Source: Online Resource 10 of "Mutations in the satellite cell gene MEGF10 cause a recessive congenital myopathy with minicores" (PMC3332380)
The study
The authors look for the genetic basis of an unclassified muscle disease in a family, and use zebrafish to test the candidate gene, MEGF10. They inject fish with one of four splice-blocking antisense morpholinos (MO1 to MO4) against zebrafish megf10, at several doses, and compare them with uninjected wild-type fish and fish injected with a standard control morpholino (COMO).

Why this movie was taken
It is one of a series recording body shape and swimming at 4 days post-fertilization. This one shows a fish given 6 ng of MO1, which targets the intron 4–exon 5 junction. Single panel, greyscale transmitted light, low magnification, no fluorescent marker. Fish in the series were tested for swimming and response to touch; whether and when this fish is touched is not stated. No clock is visible, the frame interval and scale are not given, and a small mark at bottom left is unreadable. Of 246 frames about 157 are distinct, so some repeat.

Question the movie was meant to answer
What are the body shape and movement of a fish after this treatment?

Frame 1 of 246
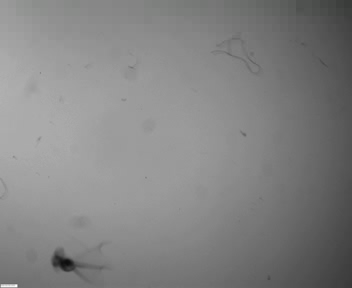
The subject is a zebrafish larva at 4 days post-fertilization, when the trunk and tail are mostly segmented myotomes flanking the notochord. In a normal larva, spinal circuits drive motor neurons on the left and right sides alternately; fast and slow muscle fibres shorten in turn, and the stiff notochord converts this into side-to-side bending that pushes the fish forward. Touch normally triggers a sharp turn and a swim away. MEGF10 is a transmembrane receptor with EGF-like repeats, known from other work to act in muscle satellite cells, where it influences proliferation and differentiation, and in glial engulfment. MO1 should disrupt splicing at intron 4–exon 5 and so reduce functional Megf10; the movie asks what this does to body form and movement.

The larva already appears to be moving: its thin tail shows as several faint, diverging traces fanning from one dense head-and-yolk region, most simply explained by tail beats blurred or blended within one frame. So at least some trunk muscle is probably being excited and contracting. The front of the body looks compact and bulky beside the slender tail, but the overlap hides true body curvature, and whether these beats produce useful swimming cannot be judged yet.

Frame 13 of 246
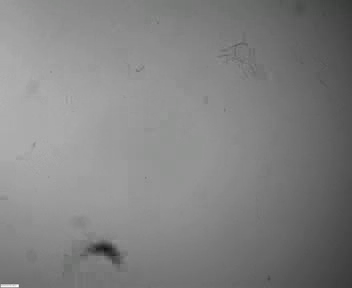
The larva is contracting its trunk muscle strongly enough to bend and turn, but has travelled only a short way. After an unchanged start, the head-and-yolk region shifts and the tail traces swing to a new angle. The animal then appears as a dense arc with the tail unresolved, less than about one body length from where it began. This fits one side's myotomes shortening together against the notochord, as in a turn or body flexion, so neuromuscular transmission and contraction are probably not abolished. The arc could also include a fixed curvature of the trunk, and smearing and block artefacts prevent separating the two.

The large fibre and other settled marks far from the larva shift too, by up to about a quarter of a body length, so the dish itself is being moved and stirs the water. Measured against the fibre, the front of the larva still ends roughly half a body length from its start, so part of this travel is its own. That is modest for a burst of tail beating and hints at inefficient propulsion, but without a frame interval, speed cannot be judged. Dish movement is a possible stimulus; no probe is visible.

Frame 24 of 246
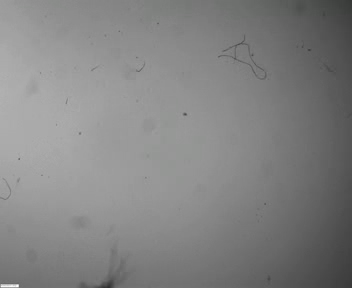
The larva is still beating its tail and turning, so its motor circuits can drive more than one isolated twitch. The earlier arc resolves into a dense anterior body with faint tail traces fanning out behind it. The body then abruptly reorients by well over a quarter turn, toward the concave side of the arc, and moves toward the edge of the view, tail trailing. Strong shortening of the myotomes on that side would explain the turn. Several tail positions blended in one image again suggest repeated bends, most simply left and right myotomes contracting in turn, though their order and rate are lost. The following frames barely change beyond sharpening; with a tail still blurred, they are probably repeats rather than rest.

The step is again short, about half a body length, which fits weak or poorly directed thrust but does not prove it. The front of the body is now largely out of view, so curvature cannot be assessed. The large fibre stays put, so the dish has come to rest, but a loose particle still drifts about a third of a body length in the stirred water, so some of the larva's shift may be passive; its rotation is not.

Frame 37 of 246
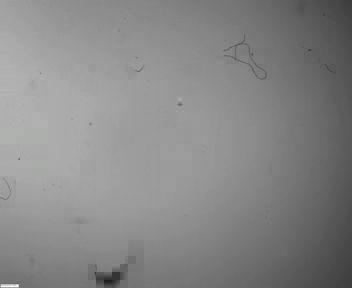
The larva reverses direction, stops, then moves again, so its motor circuits are producing separate bouts rather than one continuous burst. After leaving head-first, it re-enters as a blurred, strongly bent body, then faces back into the view with its tail trailing out. This roughly half-turn suggests strong shortening of the myotomes on one side. It then holds still with sharp outlines; its trunk straightens to only a gentle bend, so much of the earlier arc was probably active flexion rather than fixed curvature, although most of the tail is hidden. Some still images may be repeats, so the pause cannot be timed.

Both eyes show side by side, so the larva is not lying on its flank. A pale-rimmed bulge behind the head, on one side, could be a pectoral fin, yolk or a fluid-swollen cavity; this view cannot decide. By the last frame the body has shifted back toward the edge, in too coarse an image to read its posture. No touch is visible.

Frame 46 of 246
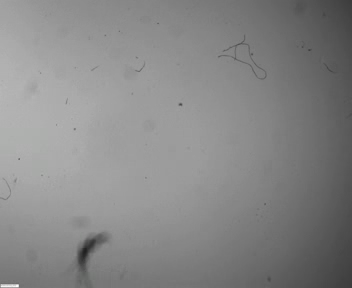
The larva makes another turn under its own muscle power, so its spinal circuits can still start repeated movements. At first the dense front of the body lies at the edge of the view, with several faint tail traces fanning out behind it. The body then reappears as a thick arc, and the faint tail traces now trail from its opposite end, out of view. This is a large reorientation, well over a quarter turn, with a shift of less than about a body length. Strong one-sided myotome shortening followed by further tail beating would explain it.

Neighbouring particles hold their places through the turn, so water flow is an unlikely cause. Much of the effort seems to go into turning rather than forward travel, which could reflect weak or poorly coordinated trunk muscle but also resembles an ordinary turn. The arc may be active flexion, smeared rotation or partly fixed curvature. The near-identical images within each pose are probably repeats, not rest.

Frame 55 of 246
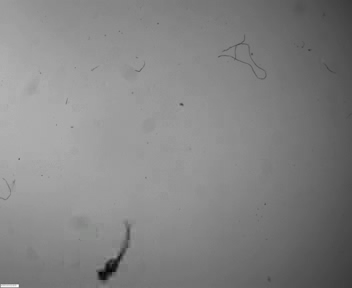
The larva makes another near-reversal, so its trunk muscles can still generate enough one-sided force to swing the whole body around. It first inches forward as a blurred arc, with several tail positions still fanning out behind. It then appears abruptly with its head pointing roughly where its tail had been, less than about a body length away. Strong shortening of the myotomes on one side, followed by a return stroke, would explain this, though the turn itself falls between distinct images.

Almost the full body is now in view: a bulky head-and-yolk region and a slender tail in one shallow curve. Since this bend is much weaker than the arc just before, most of the arc was probably active flexion or motion smear rather than a rigid deformity. A mild fixed curve remains possible, because the image is too coarse to tell it from a tail stroke in progress. Repeated turning with little net travel still hints at poor propulsion, but does not establish muscle weakness.

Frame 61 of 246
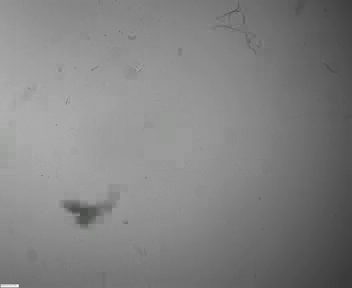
The larva keeps beating its tail, then bends its body sharply, so its trunk muscles still respond to repeated motor drive. As the image sharpens, the head is crisp while the tail shows two faint outlines that separate, pinch together and flare again at the tip. Blended left and right strokes would explain this, with fairly small sideways sweeps here. The unchanging pose probably reflects repeated images, so beat rate cannot be read.

A rounded, dark-edged bulge sits behind the head, roughly in line with the trunk, making a pectoral fin less likely than yolk, swim bladder or a swollen cavity. The trunk behind it is only gently curved, again arguing against a severe fixed bend.

The body then becomes a blurred, broad V, probably strong myotome shortening, though blending or partial refresh could exaggerate it. The large fibre shifts the same way as the larva, so much of this displacement may be passive, from dish or water movement, rather than swimming.

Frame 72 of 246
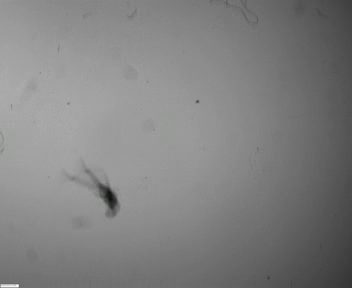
The larva swings round again and resumes beating its tail, so its spinal circuits and trunk muscles can still follow a large turn with further strokes. The blurred V holds almost unchanged, its dense front showing two lobes that may be two head positions blended during the turn. Then the head abruptly points well away from its earlier heading, with the tail trailing on the opposite side. The fibre also shifts, but not along the larva's path, and drift alone would not rotate the body, so the turn is probably active.

In the new pose the head and anterior trunk stay dense and fairly compact, while the tail splits into two clear traces and a fainter third, on both sides of the body line. Left and right myotomes shortening in turn would explain this, with the tail most visible where it slows to reverse. The bending is mostly posterior. The unchanging final images are probably repeats, so beat rate and thrust remain unknown, and fixed curvature cannot be judged.

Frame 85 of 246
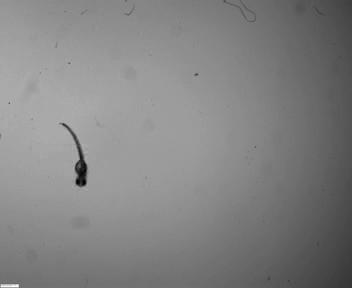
The larva turns at least twice more, beats its tail between turns, then slows or stops long enough for its whole body to be seen. It first swings by roughly 60°, then holds its heading while faint tail traces spread behind a firmer head, as expected if left and right myotomes shorten in turn. It then reorients by about 60° the other way and appears sharply outlined from eyes to tail tip. It moved less than about a body length, and a free particle moved the same way in the first step although the fibre barely shifted, so moving water may account for part of the shift, but the rotation is probably active.

This pose gives the clearest body shape so far: paired eyes, a rounded yolk or swim-bladder region scarcely wider than the head, and a slender trunk. The bulky front described earlier was therefore largely motion blur, though swelling beneath the body could be hidden. The tail curves smoothly to one side, most at its end. This rules out a severe kink in this view, but a held bend and mild fixed curvature remain indistinguishable.

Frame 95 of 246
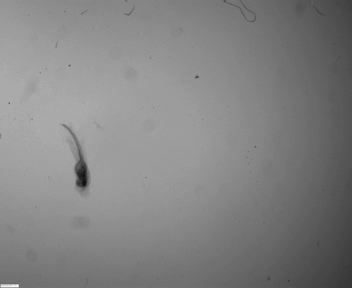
The larva rests, then starts a new bout from a standstill, so its motor circuits can still restart the trunk muscles after a pause. At first the body stays sharp and unchanged, with the tail curved smoothly to one side. A relaxed larva should lie nearly straight, so this persistent bend makes mild fixed curvature somewhat more likely than a stroke caught in progress. Repeated images may exaggerate the pause, however, and sustained muscle tone would look the same. A fine projection beside the anterior trunk is probably a pectoral fin.

The body then blurs: a faint second tail trace appears on the concave side, while the head smears forward and toward the opposite side. The resting outline persists, so this image probably blends rest with the first stroke, produced by myotomes shortening on the concave side. Two free particles shift slightly headward, so some water movement accompanies it; whether touch triggered it is unclear. The near-identical later images add no further strokes.

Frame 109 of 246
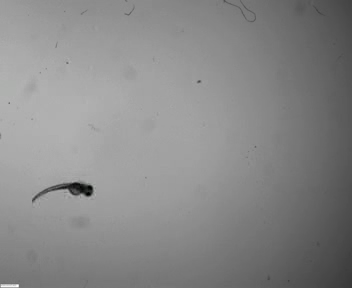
The larva follows the new bout with two large turns and more tail strokes, then stops with its head and yolk only about a tenth of a body length from where they began. Its head first swings well past a quarter turn, with three or more tail traces fanning out behind, then swings by a similar amount again. By the shorter route both turns, roughly 140° and 130°, go toward the concave side of the body, as if stronger shortening on that side keeps rotating the larva the same way; with the turns falling between distinct images, the route is inferred. The tail tip is still forked, probably a last small stroke, before the whole body sharpens at rest. Free particles shift only slightly, so the turns are active. Motor drive and contraction clearly work, but this bout yields rotation and an out-and-back shift of about half a body length rather than travel.

The resting tail again curves smoothly toward the same body side as before the bout, by about 50° along its length. Returning to this bend after strokes that swept widely strengthens the case for mild fixed curvature, though asymmetric muscle tone remains possible. The pale-centred bulge, probably yolk, protrudes on that concave side in both poses. If the larva is partly rolled, as this suggests, the curve is at least partly ventral.

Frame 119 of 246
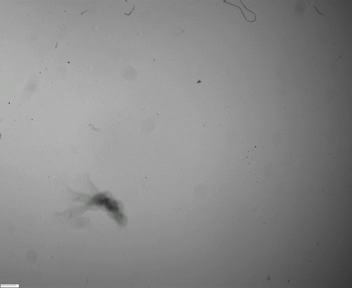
The larva starts another bout from rest, so its motor circuits can restart the trunk muscles again after a pause. First it holds the same pose, tail curved toward the side where the yolk bulges; the unchanged posture again favours mild fixed curvature over a passing stroke, although repeated images may lengthen the pause and muscle tone is not excluded.

The head then swings about 45° toward that concave side, while at least four faint tail traces fan out behind. Myotomes shortening first on that side and then alternating would explain this, but the fan also blends in rotation of the whole body, so strokes cannot be counted. The head and anterior trunk smear along the new heading, suggesting some forward thrust, yet the body has advanced only about half its length. Nearby particles barely move, so the movement is active. No touching probe is visible, and the last near-identical images add no further strokes.

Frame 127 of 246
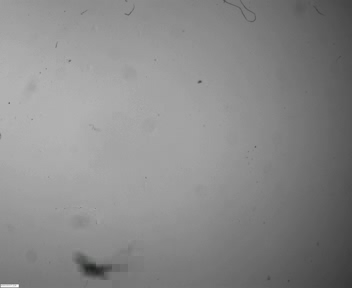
The larva ends one bout at rest, then launches another with a near-reversal of heading, so its motor circuits can still stop and restart the trunk muscles. At rest the strokes seen before have ended and the tail again curves smoothly, by about 50°, toward the side where the pale-centred bulge, probably yolk, protrudes. Returning to nearly the same bend after another bout strengthens the case for mild fixed curvature, although sustained muscle tone would look alike. Both eyes show while the bulge lies to one side, again suggesting a partial roll.

The body then reappears as a blurred arc about two-thirds of a body length away, its front apparently facing nearly opposite and faint tail traces behind. Strong one-sided myotome shortening followed by a return stroke would explain this, but the turn itself is not shown. Particles barely shift, so the movement is active. This is one of the longer steps so far, so propulsion is not abolished; the blocky image hides the strokes.

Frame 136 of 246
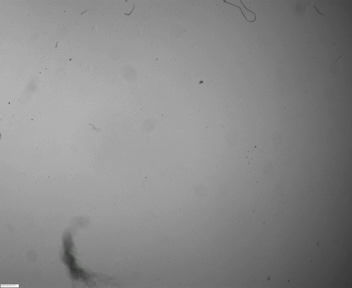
The larva continues its bout with another turn and some forward movement, so its trunk muscles are still following repeated motor drive. In the first pose, which only sharpens for a while, the tail separates into a trace that hooks at its tip, a straighter one beside it and a short, faint third. The third lies roughly in line with the head and anterior trunk and the other two to one side, so the bending looks one-sided, though blended strokes, rotation during the image and mild fixed curvature could all contribute.

The body then reappears as a long arc, its front swung toward that same concave side by roughly 40°, with faint tail traces behind. Myotomes shortening on the concave side would explain this. A faint smear beyond the front probably records the head still swinging; the round spot it meets was there before and is not part of the larva. Travel is about a third of a body length, while free particles drift slightly in a different direction, so the movement is active. The final pose barely changes, probably repeated images rather than rest.

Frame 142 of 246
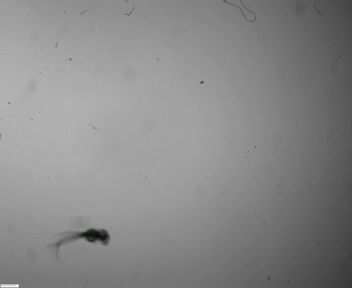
The larva carries its turn on through roughly another quarter turn toward the concave side of its earlier arc, and the tail keeps beating while the head steadies. Shortening of the myotomes on that side would explain the swing, and it supports the earlier reading of which end was leading. The body has moved well under its own length and free particles barely shift, so muscle work again yields mostly rotation.

The head and rounded yolk or swim-bladder region are now fairly crisp, but the tail splits into a nearly straight trace and a more bent one whose tip forks, one branch hooking sharply. Such blended positions fit strokes still running through the posterior myotomes. All lie in line with the body or toward the side where the bulge protrudes, so the strokes look biased, as expected if they ride on a mild fixed curve; uneven drive or unsampled opposite strokes remain possible. The last images only sharpen and add no further strokes.

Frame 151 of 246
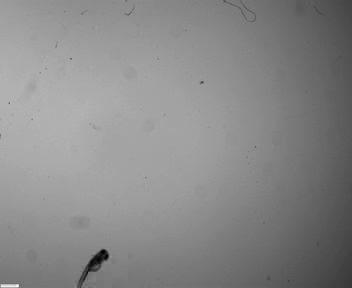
The larva makes two more large turns and then slows or stops, so its trunk muscles still follow repeated motor drive but produce mainly rotation. Its head first swings to nearly the opposite heading, with a blurred front and widely spread tail traces, as expected if one side's myotomes shortened strongly and further strokes followed. It then turns well past a quarter turn again, by the shorter route toward the side where the bulge protrudes, and sharpens about a third of a body length from where the interval began. Free particles barely move, so the turns are active; they fall between distinct images, so their speed is unknown.

The visible tail traces in the first turn lie in line with the body or toward the side where the bulge protruded before, again suggesting biased strokes, although opposite ones could lie out of view. In the sharper pose the pale bulge, probably yolk, protrudes on that same side and the visible trunk curves gently toward it. This fits the mild fixed curvature and partial roll suggested earlier, but the hidden tail leaves the test incomplete.

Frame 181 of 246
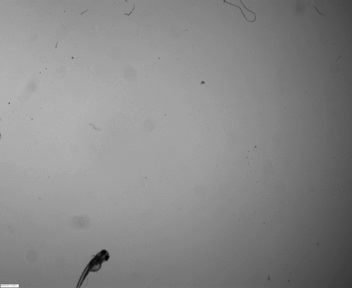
The larva has ended its bout and rests, its trunk muscles driving no visible strokes. Its head and trunk hold the same pose with crisp outlines. Free particles drift slowly meanwhile, so these are not just repeated images and at least part of the pause is real. Larvae of this age normally swim in bouts separated by rests, so stopping is not by itself evidence of weakness or fatigue.

The sharper view shows the rounded, pale bulge, probably remaining yolk, still protruding on the concave side of a gently curved trunk, with a fine projection, probably a pectoral fin, on the opposite side. Both eyes remain visible. Holding this posture without strokes supports the partial roll and mild curvature suggested earlier, and makes a stroke in progress unlikely, though low muscle tone could still maintain the bend. The tail end is out of view, so its resting shape cannot be checked here.

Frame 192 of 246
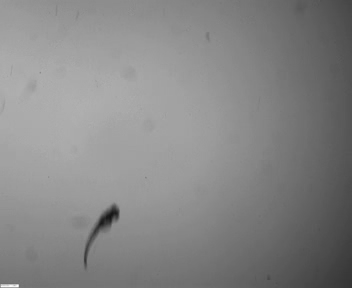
The larva is carried to a new place rather than swimming there, and its trunk muscles produce no clear strokes on the way. It first rests unchanged. Then the fibres and particles around it shift abruptly the same way, by nearly the same distance, and smear along that direction, which fits someone moving the dish to bring the fish back into view. The larva keeps its heading, and its tail is one trace rather than a fan, although a small reaction could be lost in the blur.

The tail end, hidden before, is now visible and completes the smooth curve toward the side where the probable yolk bulges. Holding this bend outside an obvious swimming bout further favours mild fixed curvature, though muscle tone or smear could contribute. The faint round spots stay put while everything else moves, so they lie in the optics; marks like these cannot show whether the water was still in earlier turns.

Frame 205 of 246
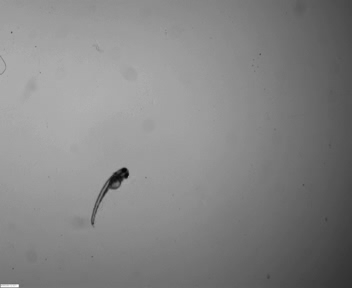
The larva remains at rest after being carried further with the dish, and its trunk muscles drive no visible strokes. Surrounding marks move with it during the last part of the shift. Once it stops, only a very slight drift remains, with heading and tail bend unchanged. The dish movement triggers no obvious escape, but its strength as a stimulus is unknown, so this does not show a sensory or motor deficit.

The sharp whole-body view shows a smooth curve from trunk to tail tip, without a kink. The bend is on the same side as in earlier rests but shallower, roughly 35° instead of 45–50°. Its constant side favours curvature built into the body over a stroke in progress, while the change in depth means that either the larva is rolled differently or some muscle tone has relaxed. Both eyes remain visible while the rounded bulge protrudes on the concave side, so the larva is probably partly rolled and curved at least partly ventrally. The bulge's thin rim and pale interior fit residual yolk, perhaps with fluid swelling. Such features could also be nonspecific morpholino effects.

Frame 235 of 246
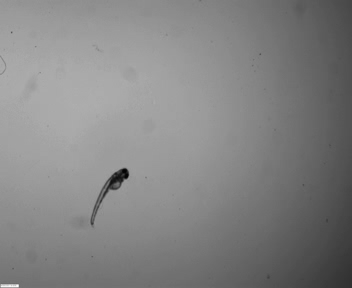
The larva stays at rest, with no tail stroke or turn and no visible delayed reaction to being moved. A few loose particles creep along meanwhile, so real time is passing, though its length is unknown.

The trunk and tail hold the same smooth curve throughout. A swimming stroke would have reversed or relaxed, so this again favours mild fixed curvature, with steady muscle tone the remaining alternative. Uninjected and COMO larvae filmed in this series rest with straight tails, so the curve is not the normal resting shape here.

The partly rolled posture also persists, and the larva makes no visible effort to right itself. Weak postural muscle or poor balance could explain this, but so could a swim bladder not yet inflated, which cannot be checked here; the uninjected larva also shows its yolk bulging to one side, so a slight roll alone is not clearly abnormal. In older larvae a roll triggers a small, held body bend near the swim bladder, toward the raised ear (PMC10006170). The bulge side should be the raised side here, so such a reflex could add to the curve, though this bend is larger and runs to the tail tip. The rest does not show paralysis, since the same trunk muscles drove repeated bouts earlier. Nothing in one larva ties its posture or inactivity to loss of Megf10 specifically.

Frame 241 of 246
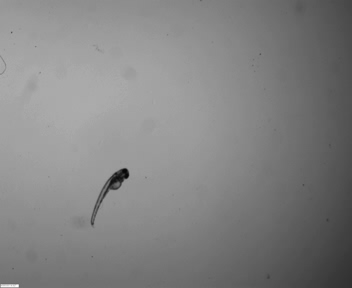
The larva remains at rest, its trunk muscles driving no stroke, turn or righting movement: the head, the rounded bulge that is probably yolk, and the tail tip all keep their places and the smooth body curve is unchanged. Some loose particles barely creep, so only a little real time may have passed, and this adds little new weight to mild fixed curvature over steady muscle tone. Heartbeat and small fin movements would be too fine to see at this magnification, so their absence says nothing about the larva's health.

The stillness does not weaken the earlier evidence that motor drive and contraction work. It leaves the picture of a larva that can drive bouts of tail strokes, mostly turning with short travel, and then rests curved and probably partly rolled. This differs from the uninjected and COMO larvae of the series, which rest straight and leave on straight paths when touched. Whether it reflects reduced Megf10 in muscle or a nonspecific morpholino effect cannot be told from this larva.

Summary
A zebrafish larva swims when spinal circuits excite left and right trunk muscles in turn, and the stiff notochord converts their shortening into side-to-side bends. This larva, given 6 ng of MO1, made repeated bouts from frame 1 to about frame 151. A new image arrives only every six frames, so strokes and most turns fall between or blur within images. Fanned tail traces indicate blended strokes, and large reorientations (for example by frames 55 and 109) suggest strong one-sided contraction. Steps between distinct images were typically 0.4 and at most about 0.7 of a body length. Corrected for dish movement, they add up to roughly ten body lengths, yet the larva ended only about one from its start: it mostly spun and shuttled. It paused at times, including around frames 85–95, 109–114 and 121–126, then restarted, so motor drive, neuromuscular transmission and contraction all worked to some degree. The dish was moved around frames 7–13 and 61–72, so part of the apparent travel then was passive. From about frame 151 the larva rested. Around frames 187–199 it was carried with its surroundings, probably by dish movement, without an obvious swimming response, and stayed still through frame 241. Whenever the whole body was sharp at rest, it curved smoothly toward the side of a rounded bulge, probably yolk. The real time between images is unknown, so beat rate and speed cannot be measured.

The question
The movie answers most of it for this one larva. It has a recognisable head, paired eyes and a slender trunk without a sharp kink, but its tail rests bent by about 45–50° between bouts (frames 90–126) and about 35° at the end (frames 205–241). Uninjected and COMO larvae in the same series rest straight (about 2° or less by the same measure), and a larva given 6 ng of MO2 is bent more, by about 80–95°. The MO1 larva is not paralysed: it turns, beats its tail and restarts after rests. Its strokes mainly rotate it, whereas a touched COMO larva crosses about two body lengths along a straight path between two images, and the uninjected larva is out of view just as fast. A COMO larva not visibly touched also made a short step, about half a body length, but kept its heading, so the repeated turning is more telling than the short steps. The series therefore supports abnormal curvature and unproductive swimming after this treatment. Touch response cannot be judged, because no probe appears here. Similar curvature with a second morpholino argues for a shared target, but does not exclude shared nonspecific effects.

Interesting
1. The tail returns to nearly the same bend after vigorous strokes (frames 90–126) and keeps one on the same side during the final rest. Fixed curvature, probably partly ventral, is likely (moderate confidence). The final bend is about a quarter shallower, so a change in roll or some muscle tone also contributes. Side views under anaesthetic, with muscle birefringence and notochord imaging, would separate these.

2. The larva seems to spin toward its concave side. Taking the shorter route between images, about 11 of 15 clear turns go that way, including all six after frame 91. Uneven muscle force, biased motor drive or the curve itself acting as a rudder could contribute (low to moderate confidence, because turns are undersampled and strokes blended). High-speed tail tracking, with motor-nerve recording and stimulated muscle-force measurements, could distinguish them.

3. Both eyes show while the probable yolk bulge lies to one side, and the resting larva does not right itself (frames 205–241). Poor balance, weak postural muscle, retained yolk or fluid, or an uninflated swim bladder could explain this (low confidence, because the uninjected larva also shows a sideways bulge). Older larvae answer a roll with a small body bend toward the raised ear (PMC10006170), so a righting reflex could add to the resting curve. Tilt-reflex tests and imaging of the ear, swim bladder, heart and yolk would help; p53 knockdown, RNA rescue and a megf10 mutant would test specificity.

